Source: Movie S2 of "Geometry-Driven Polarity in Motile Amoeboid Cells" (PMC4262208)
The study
The authors film Dictyostelium discoideum cells, starved for about three hours in phosphate buffer, in PDMS microfluidic devices closed with a glass coverslip, and ask how confinement affects the way the cells move. No chemoattractant gradient is applied; a gentle flow of buffer supplies fresh medium and oxygen.

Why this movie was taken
It shows cells on an open planar surface and cells under confinement in the same field. It is bright field, without fluorescent markers. The device has narrow channels, 20 µm high, connected by wider inlet regions where cells can move without touching side walls. The main experiments use 10 µm wide channels; the width here is not stated but is probably 10 µm. The strain is probably AX2 wild type, also not stated for this movie. A printed clock runs from 0 to 119 min; the methods give one bright-field image every 10 s. No scale bar is visible in the first and last frames.

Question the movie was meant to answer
How do the shape, speed and direction of movement of cells inside narrow channels compare with those of cells on the open surface?

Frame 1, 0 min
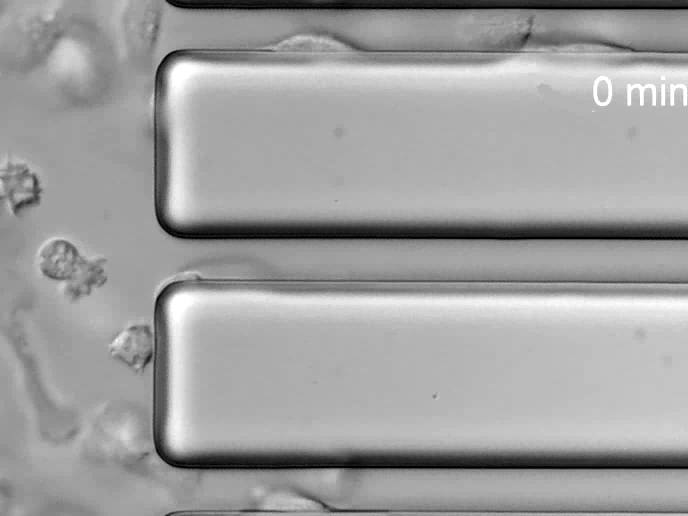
These are starved Dictyostelium amoebae, single cells that crawl by pushing out the membrane with branched actin networks at the front while myosin II contracts the rear and sides. From other work, actin bursts arise spontaneously even without an attractant, so on open surfaces new pseudopods compete and a cell often turns. About three hours of starvation starts the shift toward aggregation, but cells then still turn strongly and become clearly persistent only by 5 to 7 hours (PMC2920832), and they may already signal to each other with secreted cAMP. The experiment asks whether side walls, by limiting where protrusions can grow and offering extra surface to grip, impose a steadier axis.

At the start, the cells in the open inlet have varied shapes: several are compact with ragged, multi-directional protrusions, one smooth, round body abuts a ruffled lobe (one cell or two touching), and one is long and thin. Blurred neighbours probably sit at other heights in the 20 µm deep chamber. Inside the channels cells take two forms. Most lie against a side wall as low domes with tapered ends, adhering to and spreading along it. One flat, granular cell in the upper channel instead spreads across much of the lumen, probably gripping floor or roof. Another cell hugs the corner at a channel mouth. A single frame cannot show speed, direction or which end leads.

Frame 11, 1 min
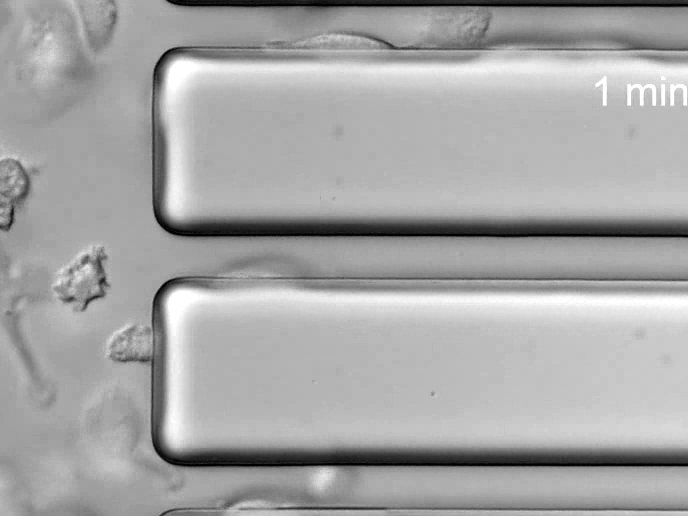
Cells on the open surface remodel without settling on one axis, while those in the channels travel lengthwise. The round body and its ruffled lobe now look like one cell, which settles that question from the first note: the lobe split into two diverging protrusions, then the body was drawn in between them, leaving a compact, ragged cell that had shifted only slightly. Competing actin-rich fronts, followed by myosin II contraction of the rear, probably explain this.

The corner cell has slid into its channel along the wall. In the upper channel, the dome-shaped cell moves deeper along its wall, while the flat cell spanning the lumen moves about 10 µm toward the inlet (if the channel is 10 µm wide), as does, more slowly, the wall-hugging cell in the lowest channel. Opposite headings argue against passive carriage by the flow; confinement seems to set the axis but not which way a cell goes along it. One minute is too short to judge persistence. The cell against the blunt end of a wall reshapes but stays attached.

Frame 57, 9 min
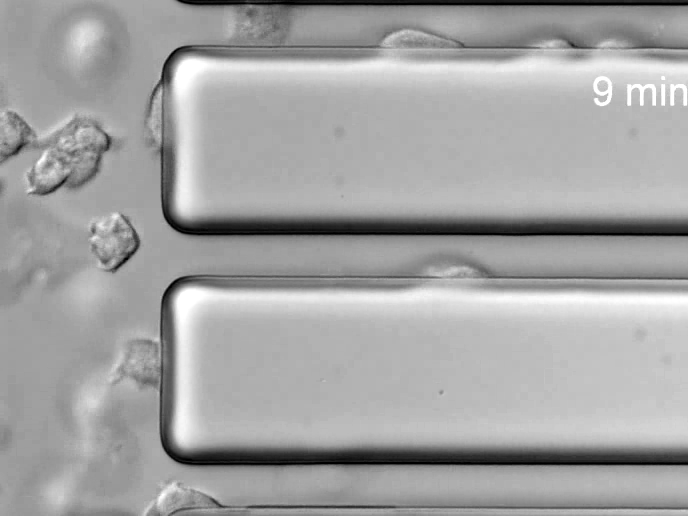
Channel cells now show sustained directional travel, while open-surface cells keep turning over protrusions for little net gain. The former corner cell has crept deeper into the middle channel at a fairly steady pace without reversing, roughly 6 µm/min if the channel is 10 µm wide. The compact open cell rounded up, re-ruffled and shifted about a quarter as far. The wall probably suppresses sideways pseudopods, so one actin-rich front persists.

In the upper channel, the flat cell covered some 50 µm toward the inlet without reversing, also at about 6 µm/min. It overlapped and passed the inward-moving dome on one side wall at about 4 min, so neither plugs the passage. It never formed a dome, so it probably grips floor or roof while the side walls leave room for only one front. The dome it passed went on for a while, then stalled and is now edging back: persistence varies. In the lowest channel, the outgoing cell has reached the mouth and wraps the corner with a ragged edge.

In the inlet, a cell has flattened into a dome on a blunt wall end, so this shape needs wall contact, not a channel; the cell on the other end stays ragged. Neighbouring open cells now touch, by chance or adhesion.

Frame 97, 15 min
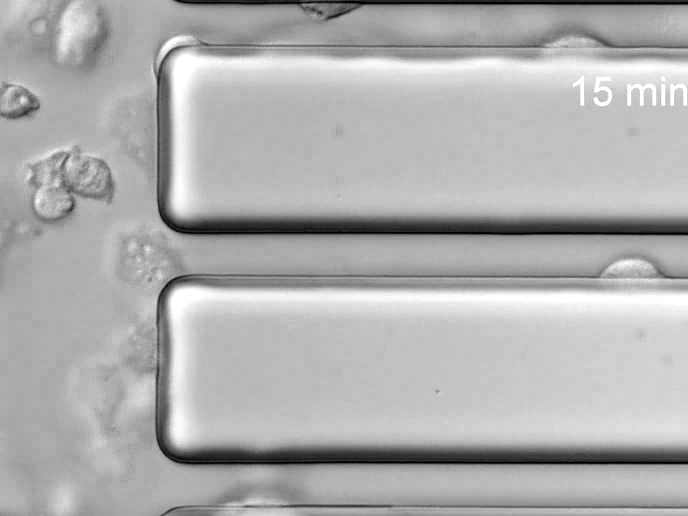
Wall contact keeps holding cells to one axis, but which end leads can switch. The middle-channel cell stays the steadiest, travelling deeper without reversing at roughly 7 µm/min if the channel is 10 µm wide, even as it rounds from a low to a taller dome. The cell that had reached the lowest channel's mouth did not leave: it turned back and crept inward at about half that speed. In the upper channel, the dome that had stalled inside now travelled toward the inlet while another moved inward on the opposite wall. A third drifted outward, then apparently back. A front probably stalled and the opposite end took over protrusion. The flat cell made no such switch: it kept its outward heading through the mouth and into the open inlet by about 14 min, and blurred there. The dome on the blunt wall end followed the corner into the upper channel.

On the open surface, the compact cell rounded up, ruffled, then spread thin near the middle channel's mouth, shifting only about 8 µm; its vesicles now show. Defocus suggests it flattened on the floor or roof. The touching cells separated and a new cluster formed, so contacts are transient, not yet evidence of aggregation.

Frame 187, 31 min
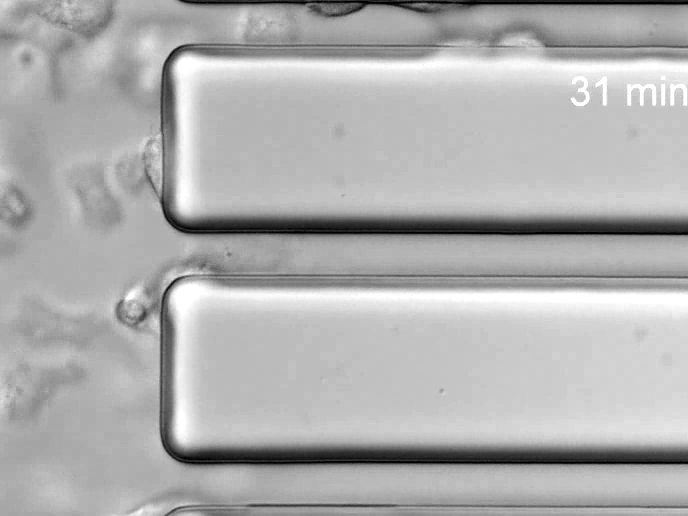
Channel cells keep moving along one axis, but this interval shows more clearly how often they reverse. The thinly spread cell at the middle channel's mouth drew out a pointed front and advanced some 35 µm inside (if the channel is 10 µm wide), then turned back at about 23 min and had nearly returned to the mouth. It stayed flat instead of doming on a side wall, so it was probably gripping floor or roof; confinement still aligned it without preventing a reversal. The steady middle-channel cell left the field by 18 min, while the lowest-channel cell reversed again and crept out to its corner.

In the upper channel, three cells moved toward the inlet in close file along one wall, either queuing or following one another through cAMP; this movie cannot separate these. A flat, textured cell from the inlet entered the same channel at about 28 min and moved some 20 µm inward at 5–6 µm/min, against that file, so the heading is not shared within one channel. The dome at that channel's corner did not commit to entering: wall-bound cells shuttled between corner and blunt end.

Open cells linked end to end at 18 min, then broke into pairs and mostly dispersed, so stable streaming has not begun.

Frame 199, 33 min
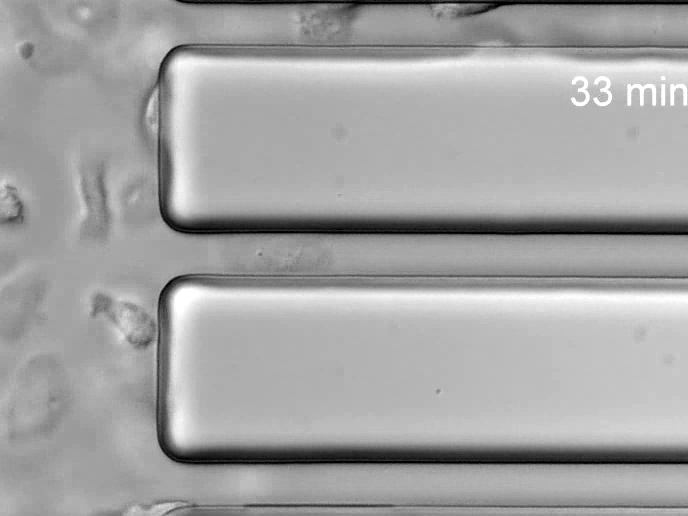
The channel cells switch heading again while staying on the channel axis. The flat cell that had nearly come out of the middle channel pulled its rear off the corner and headed back in. It stretched as its inner end extended until about 32 min, then shortened as that end drew back, for a net gain of some 7 µm (if the channel is 10 µm wide). Probably its inner front briefly won, then lost actin-driven protrusion. In the upper channel, a textured cell moved inward by about 13 µm and caught up with a wall-bound cell, against the earlier outward file.

The dome on the blunt wall end slid toward the upper channel at roughly 6 µm/min, leaving its neighbour behind, so a single wall can guide travel without confinement on both sides. In the open inlet, one cell narrowed between two spread ends and barely shifted, as expected for competing fronts. The rounded cell outside the middle channel became ragged, touched the blunt end, then protruded away from it, so contact need not align a cell at once.

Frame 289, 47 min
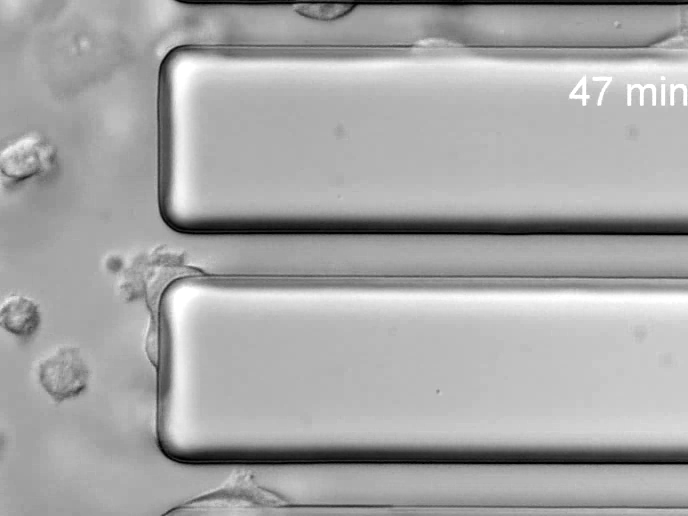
A cell inside the upper channel completes the longest steady run seen so far. The textured cell, which came in from the inlet, travels inward without reversing for about 80 µm in this interval at roughly 6 µm/min (if the channel is 10 µm wide), passes a slower wall-bound dome and leaves the field by about 47 min. Counted from the mouth, it held one heading for more than 100 µm. It never domes on a side wall, so it probably grips floor or roof while the side walls block lateral pseudopods. Another cell rounds the corner behind it at about 36 min and runs inward as a wall dome for some 50 µm at a similar pace, then slows, so either grip can carry a persistent front.

The flat middle-channel cell shows that adhesion mode can change. It shortens to a ragged body by 38 min, spreads as a low dome along one side wall, then creeps back toward the mouth, where by 47 min it has probably joined the corner cluster. The new wall grip did not fix its heading. The lowest-channel cell lingers at its corner, then reverses inward again, extending its front while its rear still reaches the corner.

Outside, cells at the middle channel's mouth touch, separate and regroup, wrapping the corner. The cluster may reflect wall adhesion, cell contact or cAMP; no stream has formed.

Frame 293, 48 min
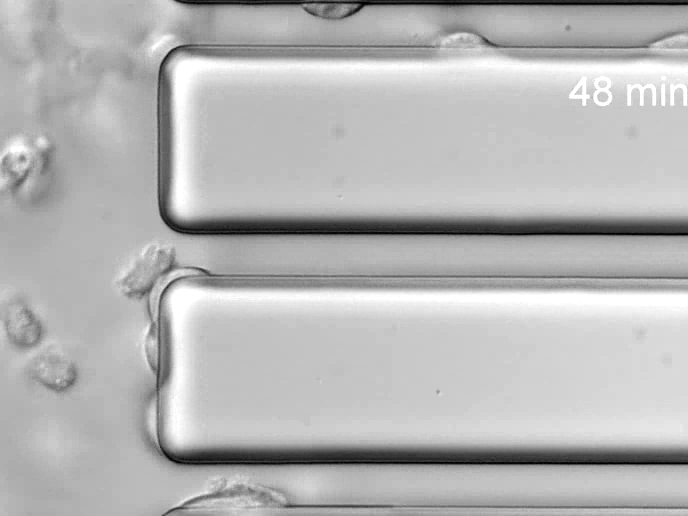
Wall-attached cells differ in pace even when they share an axis. In the upper channel, two domes on opposite walls both move inward, one by about 6 µm (if the channel is 10 µm wide) as it becomes taller, the other by only about 2 µm, so the walls do not set the speed. In the lowest channel, a ragged peak pointing into the lumen sinks back to a low, ruffled arch while both ends stay put. The arch has a double outline, with a smoother dome beneath, so two readings remain: one cell's lateral front lost actin assembly without gaining a grip, or a second cell lies over the wall-bound one at another height.

The corner cluster at the middle channel now resolves into cells with different grips. A smooth cell stays wrapped around the corner, a dome on the blunt end edges away from it, and a ragged cell contracts into a compact body alongside, probably held to floor or roof. This looks like loose contact, not fusion into a stream.

Two open-inlet cells elongate and approach until only a narrow gap remains; chance or cAMP could explain this.

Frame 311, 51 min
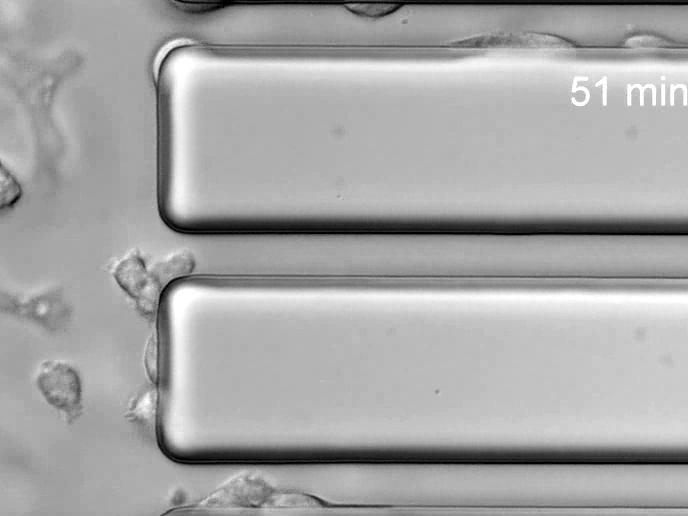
Cells change how they grip as they change course. At the middle channel's mouth, the smooth cell peeled off its corner within about a minute and joined its ragged neighbour in a lobed group, with one lobe reaching into the mouth. Their boundaries are unclear; both probably now hold floor or roof. The reverse occurs at the upper channel's corner, where a ragged cell arriving from another focal height flattened into a smooth wrap.

In the upper channel, one lower-wall dome roughly doubled its length: its front advanced about 18 µm (if the channel is 10 µm wide) while its rear barely moved, so protrusion is outrunning myosin-driven retraction. The dome ahead now edges outward, bringing them nearly head-on. The opposite-wall cell kept moving inward at about 3 µm/min.

The lowest-channel cell's rear left the corner; two humps now suggest a second cell may overlap it. The open-inlet pair did not join: one spread into a ragged sheet and recompacted after only about 4 µm, the other stretched away, giving no support for attraction.

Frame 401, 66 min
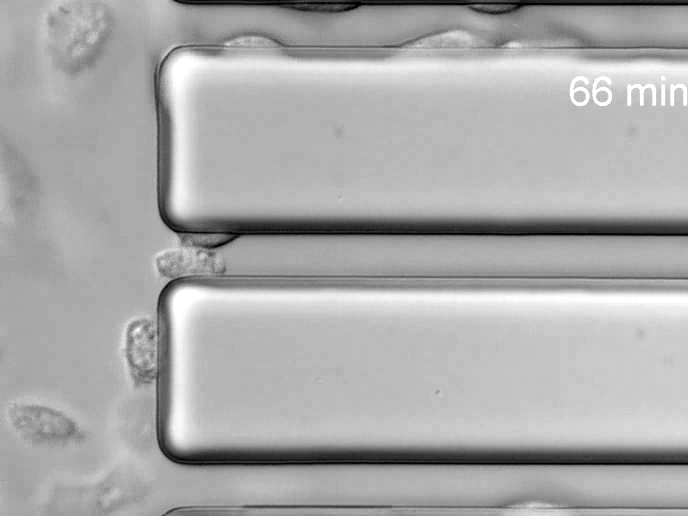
The walls keep cells on an axis, but the cells here split, stall, reverse along it or change walls. In the lowest channel the suspected second cell was real: the two humps separated by 53 min. A low dome then travelled inward along the wall for nearly 50 µm (if the channel is 10 µm wide), at roughly 3.5 µm/min, while its thin, flat partner crept out into the inlet.

In the middle channel's mouth, the lobed group resolved into a dome on one wall and a ragged cell beside it. Both stayed there for some ten minutes, the ragged one rounding up and then lengthening along the axis. Crowding, adhesion between them or failed fronts could explain the stall.

In the upper channel, the stretched dome first drew in its rear, then reversed at about 56 min and moved outward with another cell behind; opposite-wall domes also went outward. Near the mouth one cell swapped side walls: a dome on the upper wall rounded up at 58–59 min, crossed the lumen as a compact ball, touched the lower wall by 60 min and had respread there as a dome by 65 min, in the path of the outgoing cells. Contraction probably freed one adhesion before the next formed. Inward travel in the lowest channel argues against a common inlet-directed cue.

The compact open cell near the lowest channel spread, ruffled and elongated for only about 9 µm net.

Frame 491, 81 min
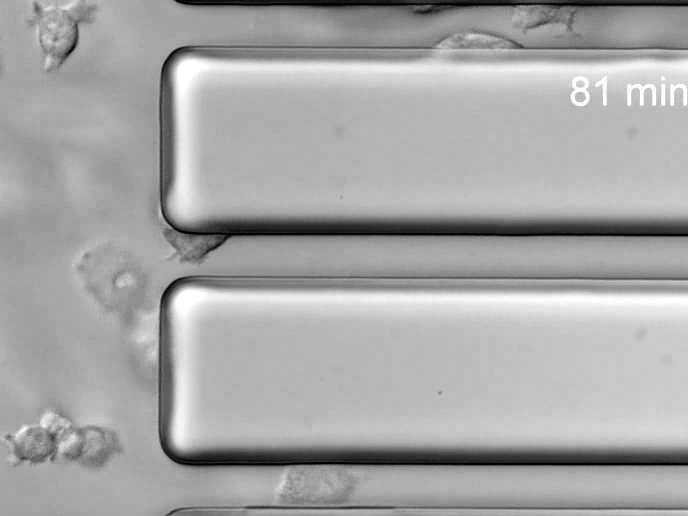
A cell that turned round on the open surface becomes a steady runner once inside a channel again. The thin, flat cell that had crept out of the lowest channel shifted lobes at the mouth, then went back in for a net advance of some 45 µm from 71 min (if the channel is 10 µm wide), speeding up from about 3 to 5 µm/min. It stayed flat, so it probably grips floor or roof while the side walls suppress lateral actin fronts. The dome ahead left the field at about 4 µm/min. A compact open cell outside the upper channel sprouted several protrusions but shifted only about 4 µm net.

In the upper channel, outward and inward cells met head-on on both walls at about 70 min. The outgoing domes stopped; on the lower wall the newcomer shrank and blurred away, and the former outgoing dome then travelled inward at 2–3 µm/min. The outgoing dome on the opposite wall also turned inward, and began to peel off near 81 min. Contact probably suppressed the leading front, but spontaneous reversal is possible.

At the middle mouth, the ragged cell rounded up, spread inward, then shifted outward and left as a flat cell in the inlet; the ragged-edged corner cell remains. The blunt-end cell rounded up and blurred, suggesting it climbed in depth.

Open cells clumped after 76 min; cAMP attraction or chance could explain this.

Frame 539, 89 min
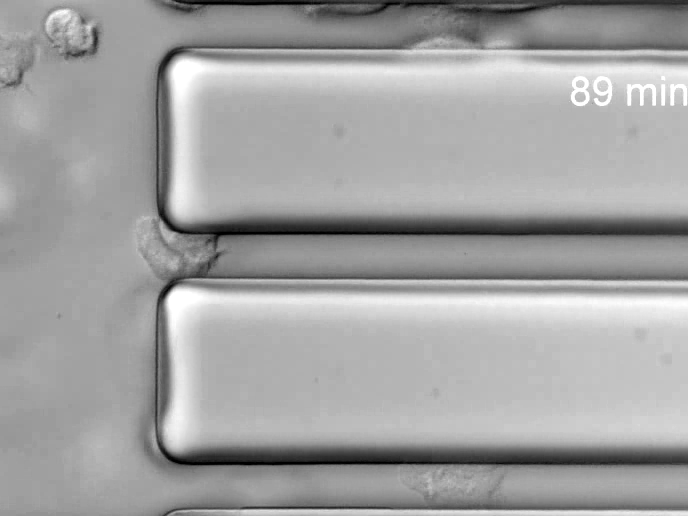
The flat lowest-channel cell sustains its run, moving some 35 µm further inward without reversing, at roughly 4 µm/min (if the channel is 10 µm wide). It lengthens with a thin trailing rear, shortens, then stretches again, so myosin-driven rear retraction probably lags and then catches up with one persistent front.

In the upper channel, a cell changes both grip and heading. The dome that had begun to peel off the opposite wall finishes doing so: its leading end spreads as a granular sheet across the lumen while a thin tail still holds the wall until about 85 min. It then turns round and travels some 20 µm toward the inlet, overlapping a lower-wall dome. An actin front probably failed at one end and formed at the other once the wall hold was gone. Opposite headings again argue against a shared cue.

At the middle mouth, a flat open cell reaches the corner cell, rounds into a small sphere at 84 min, respreads, recompacts at 88 min and then wraps around it; I assume this is one cell throughout. Neither enters, perhaps through mutual adhesion or failed fronts.

The open clump stays in contact until it leaves the field, slightly more lasting than earlier contacts but not streaming. The compact open cell only reshapes, shifting about 3 µm net.

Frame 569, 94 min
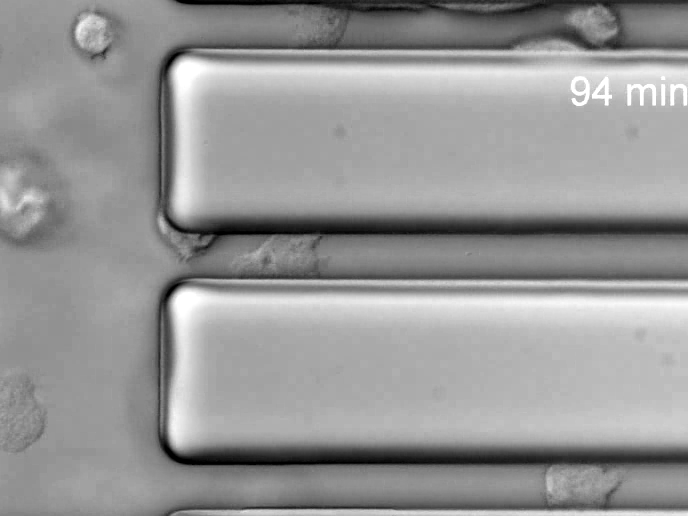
Crossing the mouth again turns a hesitant cell into a directed one. At the middle channel, the two cells separated by about 93 min: one, probably the flat cell that had wrapped its neighbour, extended a ragged front spanning most of the channel and advanced it about 20 µm (if the channel is 10 µm wide), roughly 4 µm/min. The other stayed anchored at the corner as a small wedge, so any adhesion between them was weak enough to break.

The flat lowest-channel cell continues inward at about 5 µm/min. Its rear snapped in first, shortening it, consistent with delayed myosin II contraction.

The upper-channel overlap resolves into separate cells: the flat one continues outward at 5–6 µm/min while the lower-wall domes go inward. One dome rounds up around 92 min and peels into the lumen, so wall adhesion is reversible.

In the inlet, the compact cell is briefly touched by a stretched neighbour, then rounds up, shifting only about 4 µm.

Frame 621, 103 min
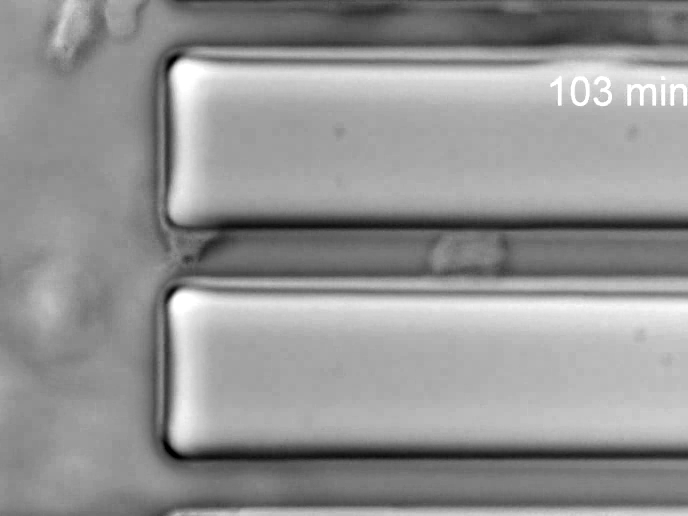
A confined cell can run fast and then stall without turning. The middle-channel cell covered about 40 µm by 100 min (if the channel is 10 µm wide), roughly 6 µm/min, and rounded up near the end of the run. It then respread between both side walls with almost no further advance to 103 min. Its leading actin front probably collapsed, and no replacement front has yet won.

The corner cell stays anchored, its lumen-facing edge tapering and growing concave while a thin tip probes across the mouth; actomyosin tension between fixed adhesions would explain this.

The flat lowest-channel cell ran inward at about 4 µm/min until it left the field. The flat upper-channel cell did the reverse, crossing into the inlet at about 5 µm/min and reaching the compact cell, which elongated but shifted only 4–5 µm.

Another inlet cell blurred while travelling about 23 µm, so open cells are not always stationary, though it may have lost its grip and drifted with the flow.

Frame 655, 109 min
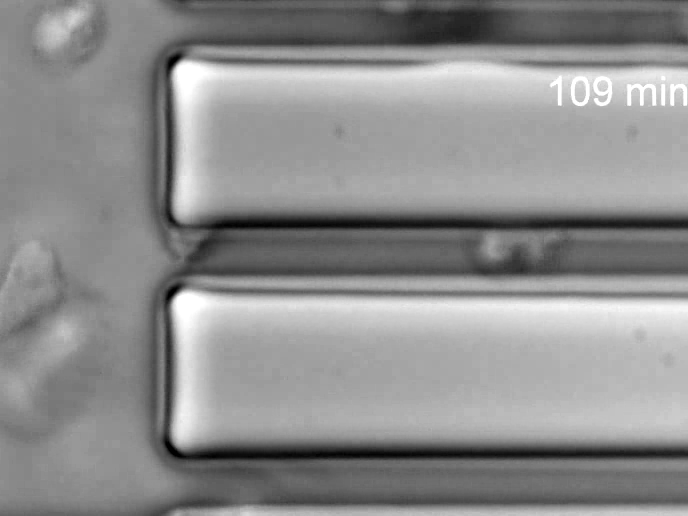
The middle-channel cell breaks its stall and restarts along its old heading. Its rear snapped in by about 6 µm by 104 min (if the channel is 10 µm wide), its front pushed forward and then partly drew back, and the cell made almost no headway until 108 min. It then gathered into a compact body and sent a new protrusion about 7 µm inward. Probably actin-driven fronts kept collapsing until one took hold; the retained heading suggests some polarity outlasted the pause.

In the upper channel, a lower-wall dome travels outward at about 4 µm/min, opposite to the earlier inward domes. The corner cell stays anchored.

In the inlet, the compact cell reshapes and rounds up with almost no net shift. The blurred cell held its place for several minutes, which weakens the flow-drift reading if it is the same cell. It then elongated beside a newly arrived flat cell; the two overlap or touch, perhaps at different heights, so this is not evidence of adhesion.

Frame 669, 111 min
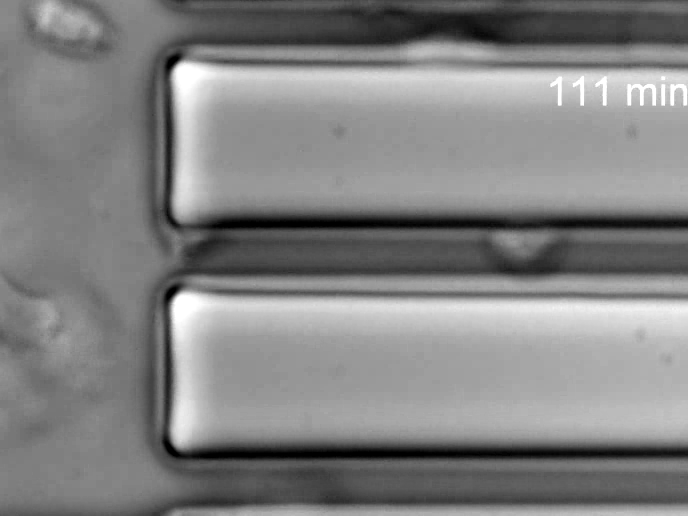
The middle-channel cell swaps grip instead of running on. The body follows the protrusion it sent out at 109 min, gathering up within about half a minute, so the restart carries it some 7 µm inward of where it had stalled (if the channel is 10 µm wide). It then settles by 110 min as a peaked dome on one side wall, pointing into the lumen and staying put to 111 min. Probably myosin II contraction released weak floor or roof contacts, and the wall offered the next adhesion, but no front extends along it.

A wall-bound cell in the lowest channel meanwhile moves inward at roughly 5 µm/min. The upper-channel dome grows taller and shifts outward by only a few micrometres, after briefly extending and withdrawing an outward front. Wall contact alone thus does not ensure travel.

In the inlet, the compact cell rounds up, then elongates without net shift. The flat cell swings its front across its blurred neighbour, more consistent with different heights than with a firm bond.

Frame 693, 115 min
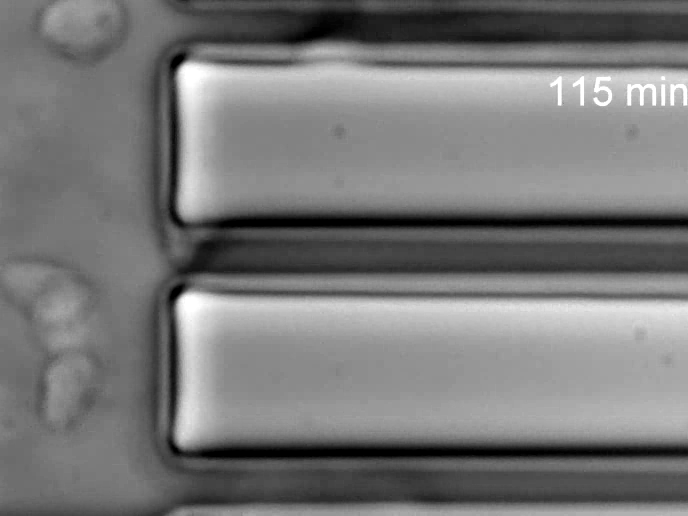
The middle-channel cell loses its new wall grip, so the wall hold I inferred last time lasted only a few minutes. Its peaked dome shrinks to a small sphere by 113 min, slides toward the inlet at about 8 µm/min (if the channel is 10 µm wide) and then vanishes between two images 20 s apart, at 114 min. Crawling could not clear the remaining 70 µm of channel in that time. Contraction probably broke the last contacts and the flow took it; a blurred round body appears just outside the mouth as the cell disappears, and is gone 20 s later. It may be this cell washed out, but the link is a guess. The corner cell stayed anchored, so losing grip was not general.

The upper-channel dome shows the opposite outcome: after pulling in its rear, it ran about 25 µm outward, at 6–8 µm/min, still attached. Rear retraction thus probably serves travel only while the front keeps its grip. A wall-bound cell in the lowest channel kept going inward at about 5 µm/min.

In the inlet, the compact cell rounded up, then spread into a smooth disc for about 3 µm net. The overlapping pair gathered up, then drew out end to end; loose contact still fits.

